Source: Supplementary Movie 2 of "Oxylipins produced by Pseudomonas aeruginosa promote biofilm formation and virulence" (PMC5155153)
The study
The authors ask what oxylipins (oxygenated fatty acids) made by the bacterium Pseudomonas aeruginosa from oleic acid do in its physiology. They test two of them, 10-HOME and 7,10-DiHOME, on motility, surface growth and infection.

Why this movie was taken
It is the control, without 10-HOME, for a companion movie made with 10-HOME added. According to the text the strain is ΔDS, a PAO1 mutant lacking genes PA2077 and PA2078 and deficient in making both oxylipins; the caption does not name the strain. Twitching is surface movement driven by type IV pili. A 100 µl drop of solidified twitching medium on a coverslip was stabbed to the bottom with bacteria, kept 6 h at 37 °C, then placed inverted on an Olympus BX53 microscope and filmed at the expanding edge. Single greyscale view; no fluorescent marker is mentioned. Playback is accelerated 4x; frame interval and total real time are not given, and the frames shown have no clock or scale bar.

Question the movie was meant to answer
How do the bacteria at the edge move, and how does the edge change over time, without the added compound?

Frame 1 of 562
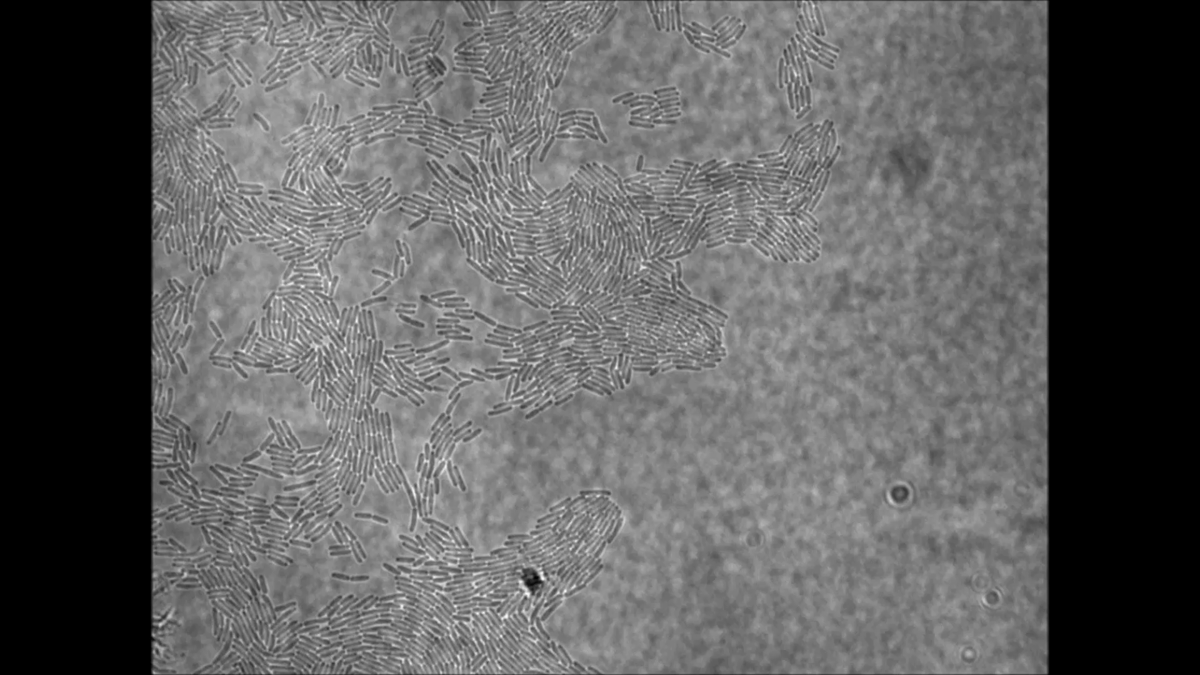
The bacteria here are rod-shaped *Pseudomonas aeruginosa*, probably the ΔDS mutant that makes little 10-HOME or 7,10-DiHOME, spreading between agar and coverslip. In this species, type IV pili extend from the cell poles, attach to the surface or to a neighbour, and retract by pilin disassembly, pulling the cell along. Because pili, cell contacts and secreted matrix couple the rods, twitching at such interfaces is usually collective: rafts push outward and thinner trails of cells follow. With no 10-HOME added, the film should show how this edge advances on its own, as the baseline for judging the compound.

After 6 h the colony already has the architecture of an active twitching front. The rods lie flat, mostly one cell thick, and pack side by side into blunt rafts that project into uncolonised agar, their cells often aligned with the raft's long axis. Behind the rafts, cells form a lattice of branching streams around nearly empty gaps, where only a few lone rods or small groups remain. Almost no single cells lie ahead of the front, which fits movement that depends on neighbours. A few small clusters look detached, though they may join cells outside the field. A still image cannot separate pilus-driven motion from growth pushing; displacement over the coming frames should.

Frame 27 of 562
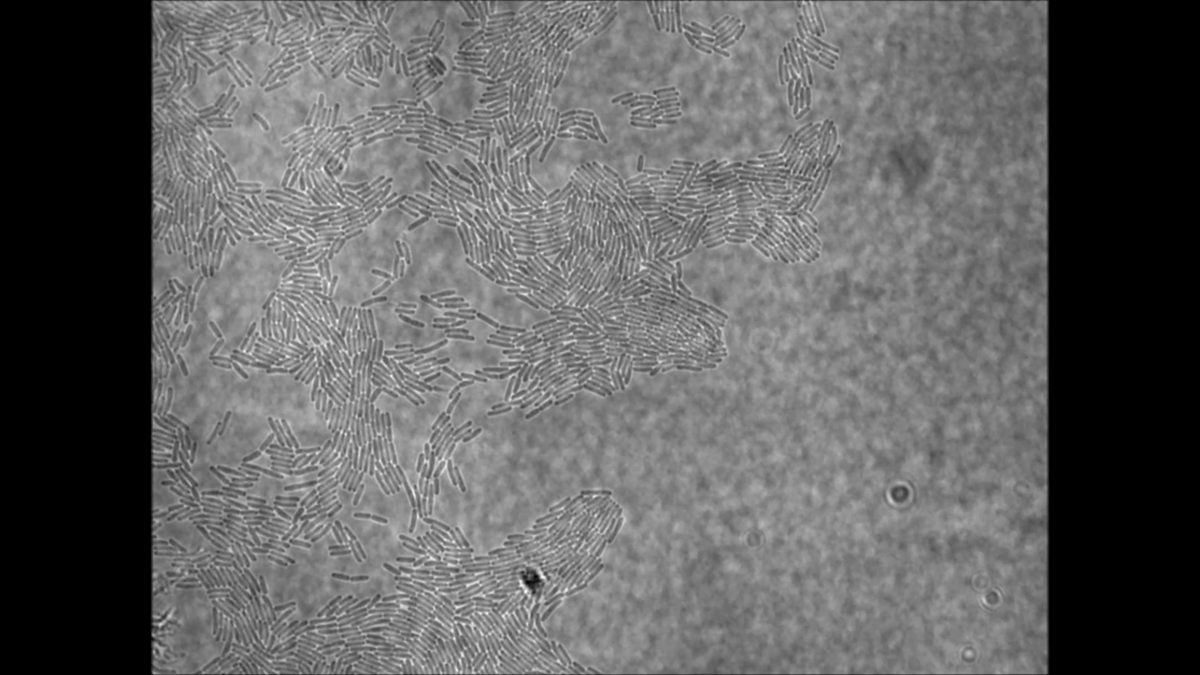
The front holds its position over this interval, while rods behind it are already slipping along their streams. The raft tips keep their outlines to within a few hundredths of a cell length. In the main inner stream, in the neck leading to the forked raft and in the dense mass behind the lowest raft, many rods slide along their long axes by about a tenth of a cell length, so the motion is broader than a few loose cells. Lone rods in the gaps stay put, which is compatible with neighbour-dependent motility but weak evidence over so short a time.

If 4x playback means an ordinary video rate, the interval probably spans only several seconds, far too short for growth or division to displace cells. The slips would then more likely come from pilus retraction or relaxing contact forces than from growth. In other work, single pili retract at around a micrometre per second, but in packed rafts opposing pulls and adhesion can largely cancel, so active pili need not produce immediate advance.

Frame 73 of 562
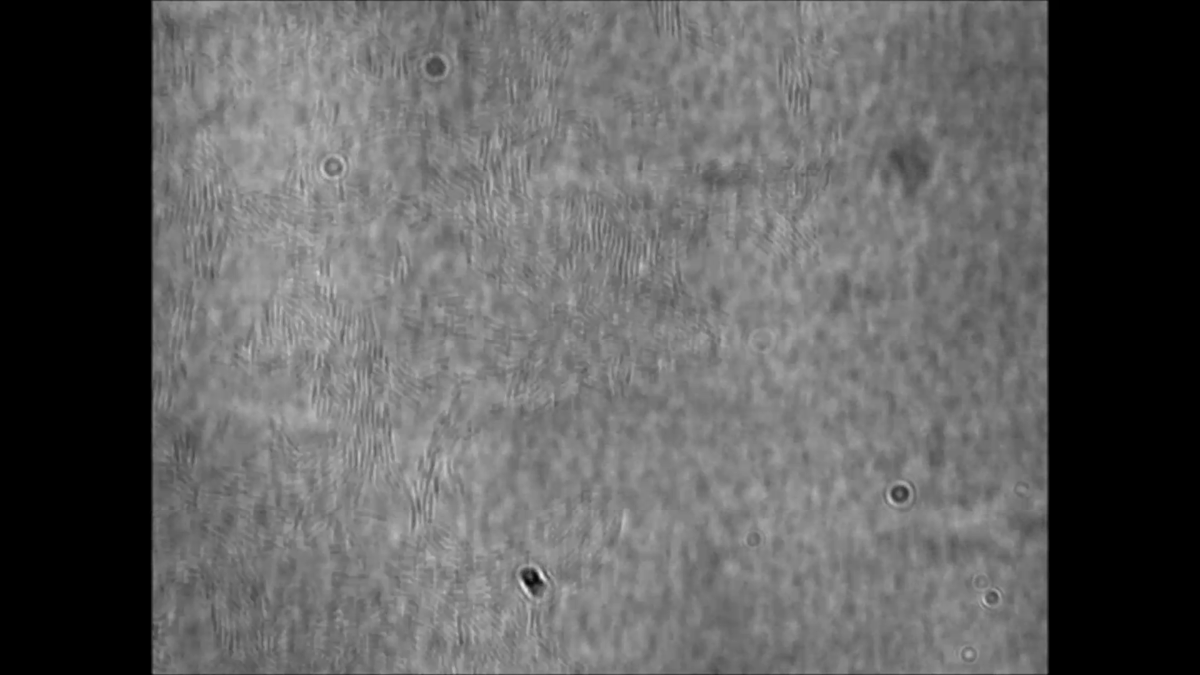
The colony keeps flowing internally while its edge barely advances, and then the cells drop out of view, probably because the specimen lost focus or was jolted. Dispersal is unlikely: faint striations remain where the dense rafts and streams lay, and specks in the light path stay sharp and in place.

Before that loss, rods in the neck of the forked raft slide toward its tip by roughly a sixth of a cell length, and the fastest rods in the dense masses and behind the middle raft slip by about a quarter. In the upper bridge between the inner stream and the main mass, rods change places and the link thins. The raft tips gain less than a tenth of a cell length, and lone cells in the gaps do not move. The slight slipping seen earlier therefore does build into sustained flow. Pilus pulls between neighbours would explain rods sliding past one another within what may be only seconds, and adhesion or misaligned pulls could keep most of that motion from reaching the edge.

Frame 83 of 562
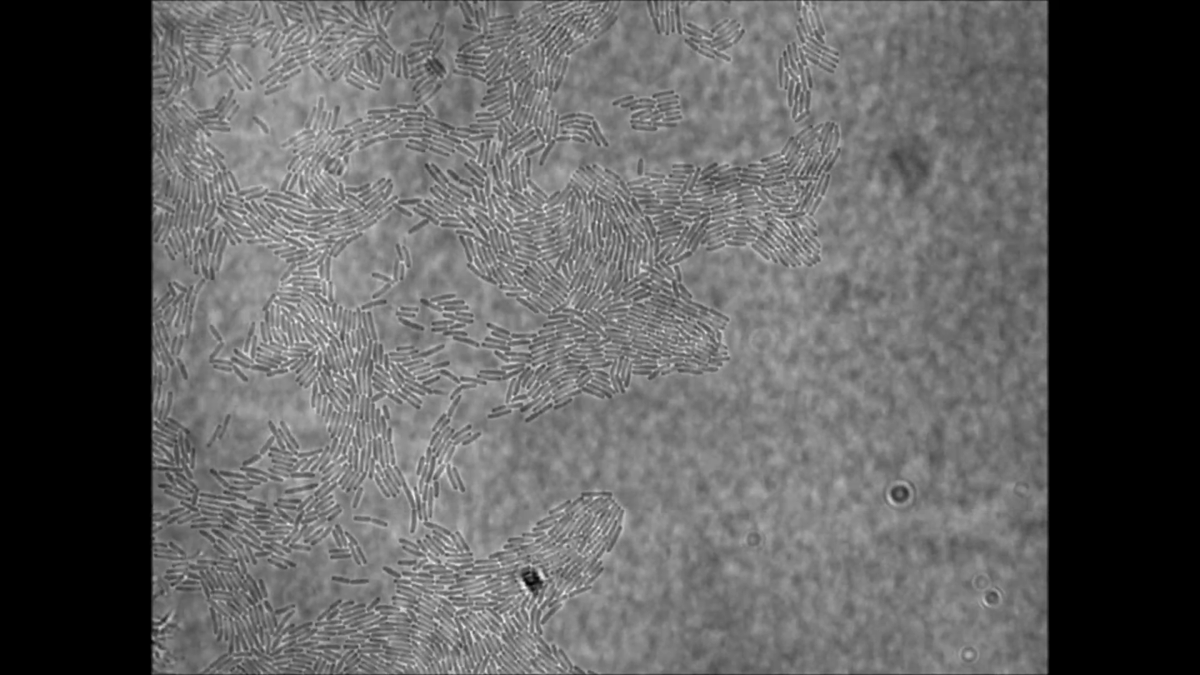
The colony never dispersed. The rods come back into view where the faint striations of the rafts and streams had remained, so the same front was there throughout and the loss was optical. The whole cell layer, lone rods included, returns displaced by about a seventh of a cell length in one direction, while a speck in the light path hardly moves. A jolt of the specimen that also disturbed focus would explain both, and this shared shift should not be read as twitching. Once the cells are sharp again, they show no visible motion to the end of the interval: the three blunt rafts gain no ground, and even loosely placed rods in the gaps neither slide nor turn.

The return of the lattice intact argues against loose, freely drifting cells. Adhesion to the surface, contacts with neighbours and thin-film or agar confinement probably hold them in place. The sharp interval is only a handful of frames, too short to show whether the internal sliding seen before the loss has stopped. The refocused arrangement now gives a clean reference for detecting real displacement later.

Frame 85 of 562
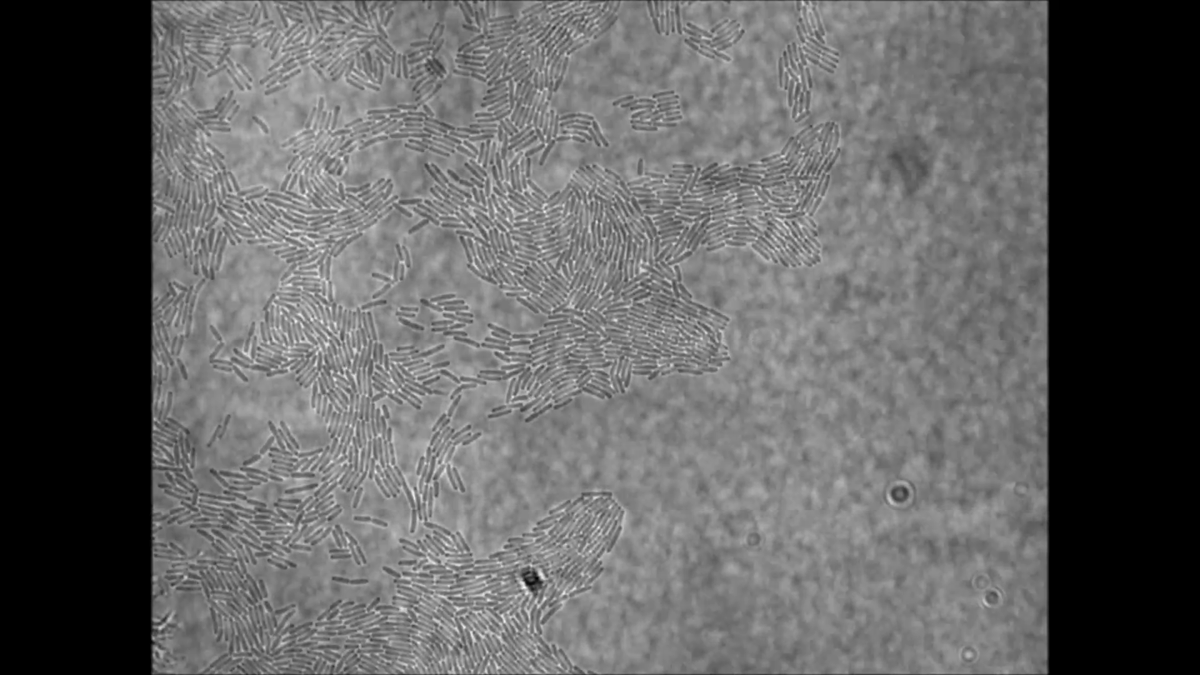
The colony did not visibly change over these two frame steps: the rods at the forked tip of the leading raft keep the same neighbours and angles, the other raft tips gain no ground, and the lone cells in the gaps stay put. So brief an interval says little about motility. Even a pilus retracting at the roughly micrometre-per-second speed known from other work might move a cell too little to see, depending on the unknown frame interval, and growth would be slower still.

The stillness does show that the refocused cells are not drifting or being carried by fluid flow, so the arrangement remains a sound reference. The two lobes of the forked tip hold cell groups pointing in different directions, probably a record of earlier divergent advance, but no splitting is under way here.

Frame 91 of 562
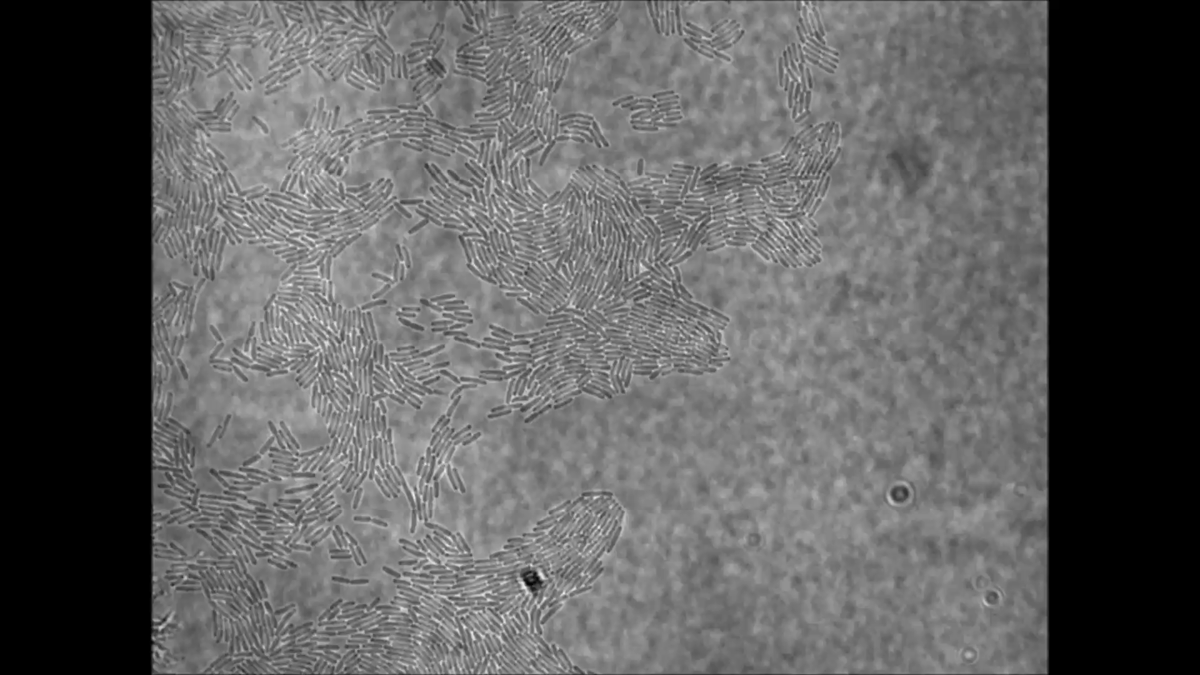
The colony again shows no visible displacement over these six frame steps. The rods in both lobes of the leading raft's forked tip keep their neighbours and angles, and the other raft tips gain no ground. The slight sharpening of cell outlines in the last frame is probably a small focus change, not a response of the cells.

The narrow gap between the upper lobe and the small file of rods just beyond it is a useful test site. In other work, type IV pili reach several micrometres, so pili from either side could probably span it, and net pulling across it should draw the cells together. The gap neither closes nor widens, so any pili linking the two groups are producing no visible net movement, whether absent, idle or held against adhesion. With the frame interval unknown, this says only that the front is quiet on this timescale, not that the strain cannot twitch.

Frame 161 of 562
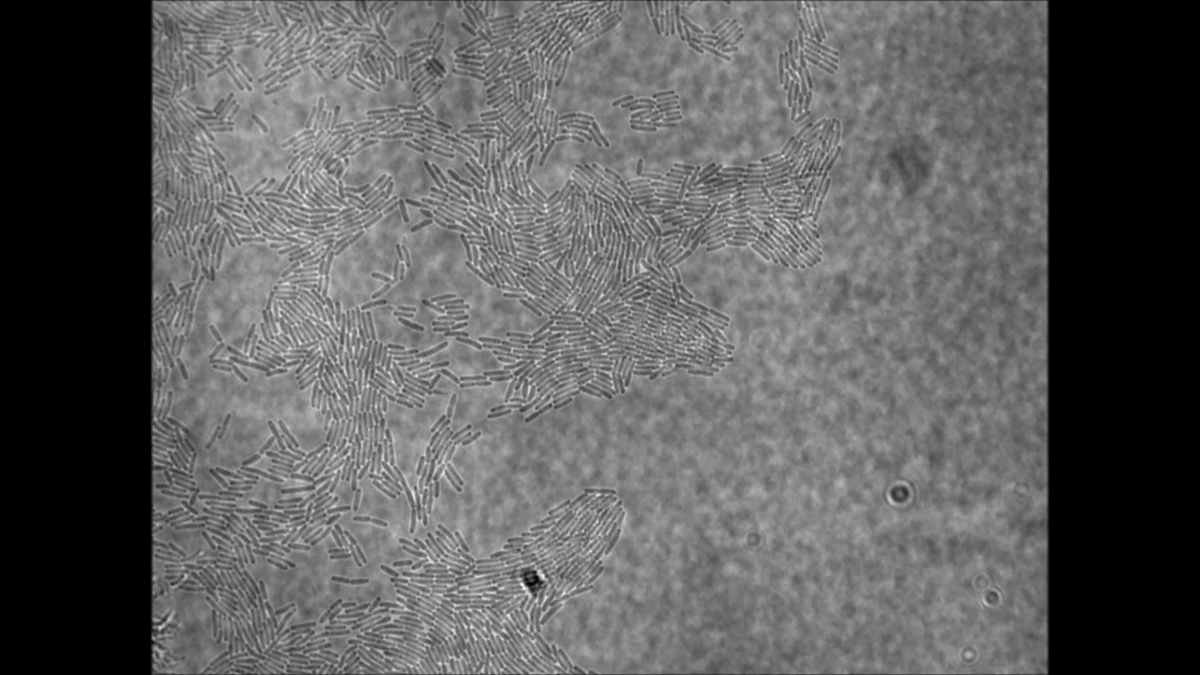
The front is creeping outward slowly and collectively, but the larger motion lies behind it. The blunt tip of the middle raft gains a tenth to a fifth of a cell length over clean agar, and the lowest raft and upper lobe of the forked raft gain about a tenth, while the lower lobe holds. Tip rods stay flank to flank, and no scout breaks away. In the main inner stream the fastest rods slide about a third of a cell length along the stream, roughly at right angles to the front's advance, and rods in the mass behind the lowest raft slide about as far or a little more. In the upper bridge a rod swings from slanting to steep, and the thread joining the upper arm of the loose Y-shaped group to the main mass parts. Specks in the light path and most isolated rods stay put, which rules out drift.

Coordinated pilus retraction, with cells pulling on neighbours and on the surface, would explain rods shearing past one another. Growth pressure should push cells apart, not feed files sideways, so it fits this pattern less well. The lone rods' stillness fits neighbour-dependent motility.

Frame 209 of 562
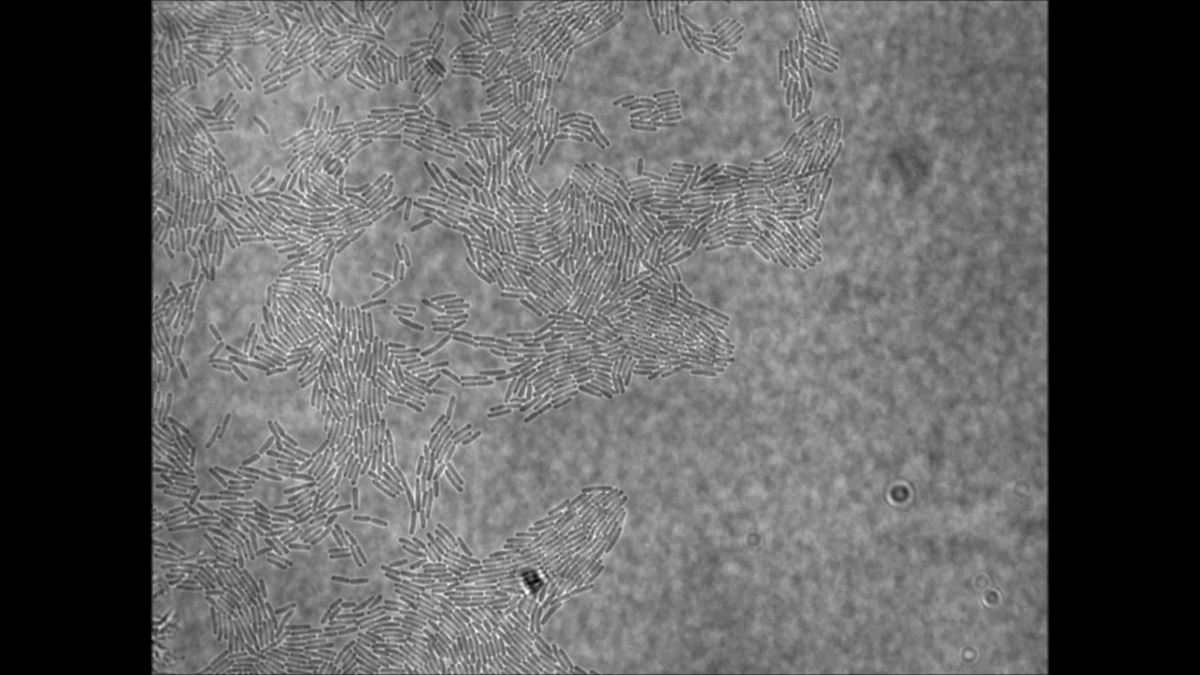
The front keeps creeping, and the lowest raft moves most. Its rods slide forward along their shared axis, those in the core by about a sixth of a cell length and the fastest by more than a quarter, and a few corner rods push out ahead of the rest while still touching them. The upper lobe of the forked raft and the middle raft gain only about a twentieth of a cell length, and the lower fork lobe holds its ground. Core rods outpacing the rim suggests that cells inside a raft are being pulled along their neighbours, with the outermost cells held back by adhesion or by opening new agar.

Behind the front, the main inner stream and the neck of the forked raft keep sliding along their length, by about a tenth of a cell and up to a quarter. In the thin links to the inner stream, the pivoting rod of the upper bridge comes upright and a rod in the lower bridge swings toward the file beside it. Fewer flank contacts probably let such bridging cells respond to individual pulls, though tension in the file could look the same. No cell leaves a raft tip alone, so forward movement remains collective.

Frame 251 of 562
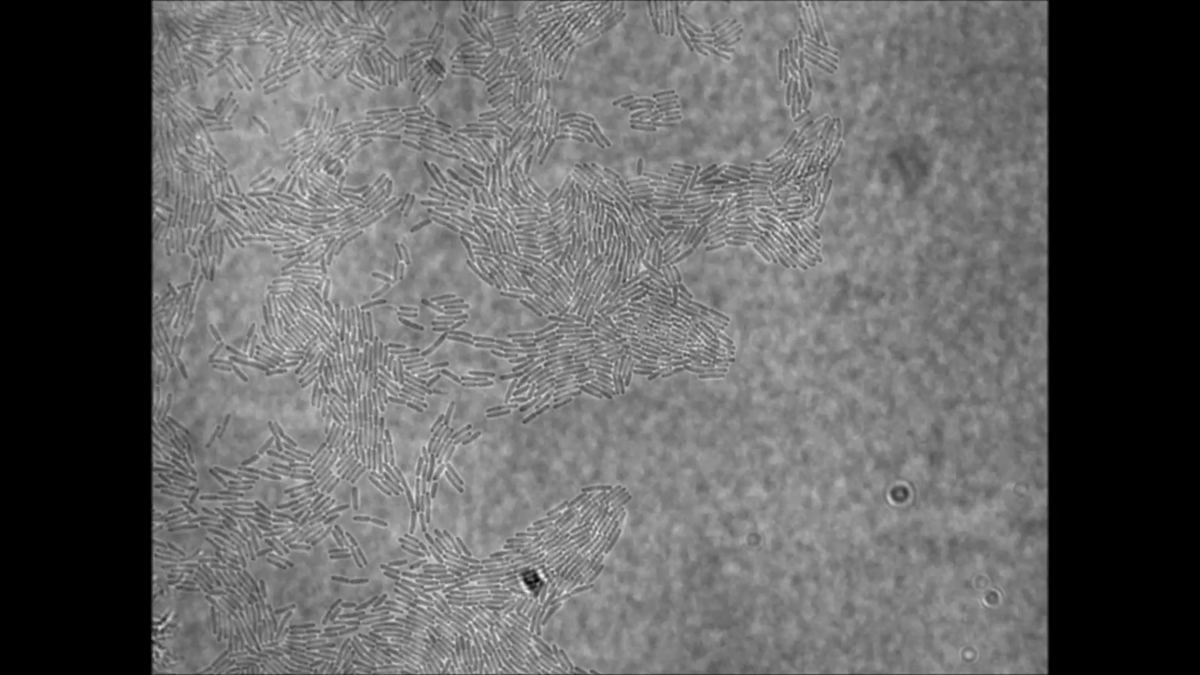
The front keeps creeping as cohesive groups. The lowest and middle raft tips each gain about a twentieth to a tenth of a cell length, while the forked raft's tips essentially hold even though rods in its neck still slide slowly toward them. The thin links behind the main mass now fail. In the upper bridge a gap opens between the rods on the inner stream's tip and those on the main mass, and the rod that had pivoted settles against the stream side. In the lower file the last rods move away from a small group left behind. The rear of the main mass is moving toward the front, so it is probably pulling its followers until end contacts give way.

The loose Y-shaped group shows smaller slips. A rod on its upper arm slides back toward the fork, and rods at its lower end extend toward the raft below. Such axial sliding probably reflects pulls by pili at the poles, although passive tension would look similar. Isolated rods stay put, so the shifts are local, not specimen drift.

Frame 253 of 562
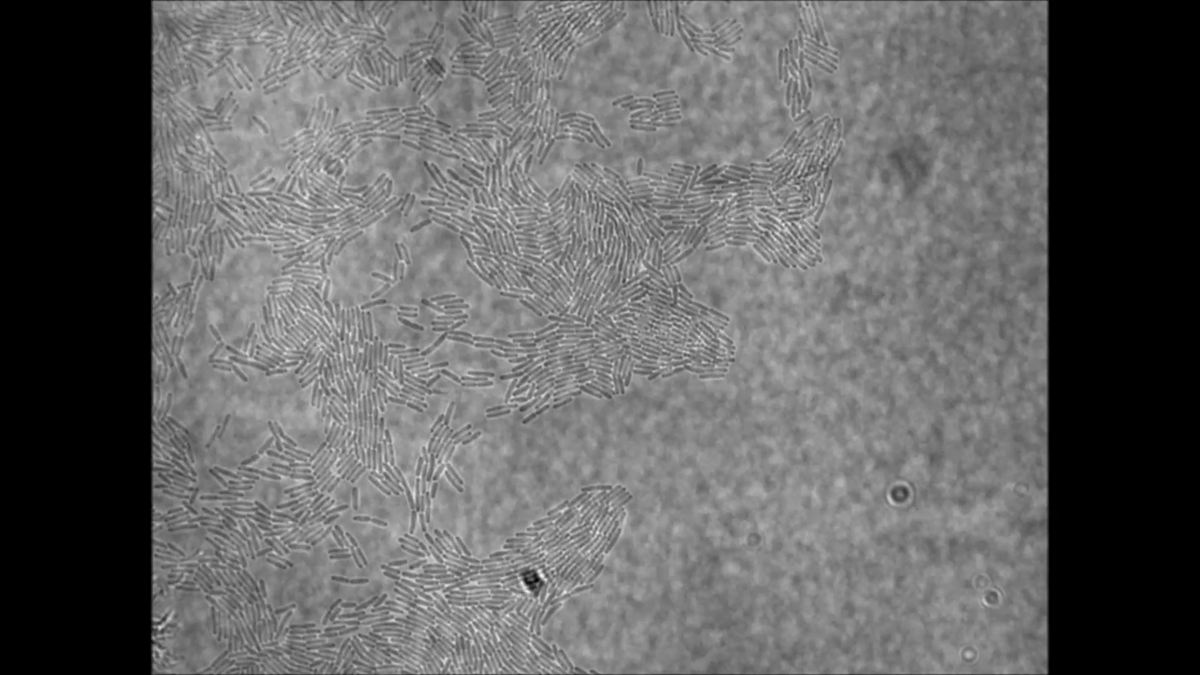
The colony did not visibly change over these two frame steps: the raft tips hold their ground, the rods in both lobes of the forked raft keep their neighbours and angles, and the cells of the loose Y-shaped group stay where their last small slips left them. This does not mean the front has paused. At the creep seen over the preceding interval, at most a fifth of a cell length in 42 frames, even the lowest raft would gain only about a hundredth of a cell length here, too little to see.

The stillness does exclude a large, abrupt jump by any clearly resolved rod at the edge. In other work, twitching *P. aeruginosa* can snap sideways when a taut pilus lets go. No such release shows here, but so short a sample cannot tell whether the packed rafts suppress these snaps or they are simply infrequent.

